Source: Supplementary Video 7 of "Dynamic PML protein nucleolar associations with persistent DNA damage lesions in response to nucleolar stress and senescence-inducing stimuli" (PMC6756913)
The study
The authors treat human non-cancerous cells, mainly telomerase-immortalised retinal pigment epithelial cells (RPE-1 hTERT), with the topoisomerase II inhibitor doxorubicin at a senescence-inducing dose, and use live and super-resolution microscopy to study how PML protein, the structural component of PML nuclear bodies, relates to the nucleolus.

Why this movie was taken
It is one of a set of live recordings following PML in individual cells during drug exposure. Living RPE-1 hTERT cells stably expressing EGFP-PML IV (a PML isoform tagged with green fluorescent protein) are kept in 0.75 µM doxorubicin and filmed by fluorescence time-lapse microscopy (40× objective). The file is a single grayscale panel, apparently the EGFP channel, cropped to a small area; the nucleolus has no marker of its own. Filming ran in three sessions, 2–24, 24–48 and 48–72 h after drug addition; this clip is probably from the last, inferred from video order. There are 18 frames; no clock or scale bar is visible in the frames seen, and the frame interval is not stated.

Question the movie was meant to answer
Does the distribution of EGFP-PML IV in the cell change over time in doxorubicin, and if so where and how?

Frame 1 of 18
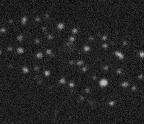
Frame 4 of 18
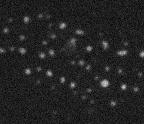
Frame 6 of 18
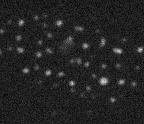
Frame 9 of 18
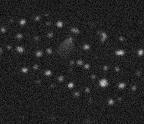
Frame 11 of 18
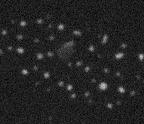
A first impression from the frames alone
A broad PML layer starts at one compact body and grows until it reaches a second, while most PML stays in bodies. Frames show: a faint PML patch lies beside one body in frame 1, is a broad oval by frame 9, has a dense margin by frame 11, has a curved rim from frame 14 and is an open cup in frames 17-18. The lower edge reaches a dim body around frames 13-14, and that body stays as the rim's lower end. Established: PML can gather as caps or bowls on nucleoli disturbed by doxorubicin. Inference: the layer probably coats a nucleolus. Two pre-existing bodies at its ends would suggest that bodies mark or anchor the path of the sheet, rather than PML settling evenly over the surface. The shape matches known structures; the less expected part is growth from one body to another.

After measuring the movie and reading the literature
PML layer meets two dots, likely by chance
In one drug-stressed human cell a thin layer of PML protein spreads from beside one PML dot until it meets another, but dots are so crowded that a layer this size would often meet two by chance, and in the one comparable movie the layer does not run from dot to dot.

PML normally sits in compact nuclear bodies. Under doxorubicin some of it coats the disturbed nucleolus as a cap, a bowl in three dimensions. The first reader saw such a layer grow from one body to a second and proposed that bodies mark or anchor its path. Three tests this needs cannot be run here: depth of the bodies, a nucleolar marker, and a count over many caps.

The growth is real. With frames aligned on surrounding bodies, signal in a fixed window over the layer rises 3.6-fold, while overall brightness is flat and saturation negligible. The lower body is there from frame 1. The layer closes a 12-pixel gap to it, joining at frame 12 by a blurred threshold and at frames 13-14 by eye. The upper body already touches the haze in frame 1, so a start from that body was not filmed. The spread goes left first and then down.

Anchoring remains untested, with mixed evidence. Bodies are dense: the final outline placed at random has two or more bodies on its edge in 43-46% of placements at the strict tolerance, and two well-separated ones in 23-29%. One cell therefore says little. In the only other opened movie of a forming cap, haze appears between three bodies; one joins the side, the brightest becomes the pole, a third stays outside, and the cup ends free. Bodies at both ends are thus 1 of 2 caps. In favour of a physical link, the end bodies approach each other more than most of 70 control pairs, and the lower body shifts with the rim after contact, although the layer biases these centroids. The upper body dims, but reference bodies dim too, and its loss is far below the layer's gain.

The paper already prints this event. Figure 4A, Cap#4, is the same cell at 63 hours, 5 minutes per frame, ending as the margin reaches the lower body. The text attributes caps to diffuse PML gathering on the nucleolar pole, as does PMC11466457. Figure 3A shows a body beside one cap end and none at the other. Supplementary Figure 7C shows a cap at a marked nucleolar border but is too small to score. No passage read discusses bodies as endpoints.

Ordinary cap formation in a crowded field of bodies is the best account (about 75%). Bodies as landmarks remain possible (about 12%); many marked caps imaged in depth, scored against body density, would decide.

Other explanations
1) Bodies mark or anchor both ends of the sheet: about 12%. For: upper body at the layer's corner from f1; rim maximum at the lower body; approach of the two bodies; movement of the lower body with the rim; a hollow body beside one end of the super-resolution cap. Against: 0 of 1 in s006; only one end has a body in the super-resolution cap; the pair is expected by chance in 23-29% at the strict tolerance. 2) Bodies, including others in the nucleus, feed the sheet: about 20% as a partial contributor. For: absorption in s006; the upper body dims (mean 58 to 44). Against: its loss is about 300 units against a gain near 6,800, and reference bodies also dim (81.7 to 60.3 by f16; 51 to 44 by f18), so its dimming is not specific. Summed loss of all bodies could not be budgeted: the rest-of-nucleus signal varies from 68,700 to 96,800 without trend. 3) Projection, end bodies at other depths: about 30%, not exclusive, untestable here. 4) A layer already present coming into focus: about 5%. Against: surrounding bodies stay sharp and in register and two measured bodies dim slightly while the layer brightens and its outline extends. A change in layer tilt or nuclear rotation about an in-plane axis is not excluded.

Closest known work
Nearest: PMC6756913 (source, opened): same cell, same growing cap, printed as Cap#4 in Figure 4A. Left as new: only that its edge meets a pre-existing body at each end, in one cell, which the passages read do not describe. PMC11466457 (eLife 2024, opened, passages around search words): same group, cells and drug; says PML bowls start as diffuse PML accumulating around the nucleolar cap, and adds rDNA damage; bodies as start or end points are not mentioned in those passages. PMC5095151 (seen in search, not opened): PML with nucleolar constituents in plant nuclei; different process. Five searches found no paper on bodies anchoring the layer; they cover openly licensed titles and abstracts only.

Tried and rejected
Artefacts: splicing, rescaling, saturation, lateral drift. Growth aimed straight at the second body: not seen. Two edge bodies rarer than chance: no; the 4 px test of a check was lenient, so it was rerun at 2 and 3 px. Tension between end bodies: borderline and partly biased by the layer. Upper body as main PML source: too small and not specific. Nuclear budget: too noisy. Reference body at the right left its aperture at f17-18, so those values were not used.

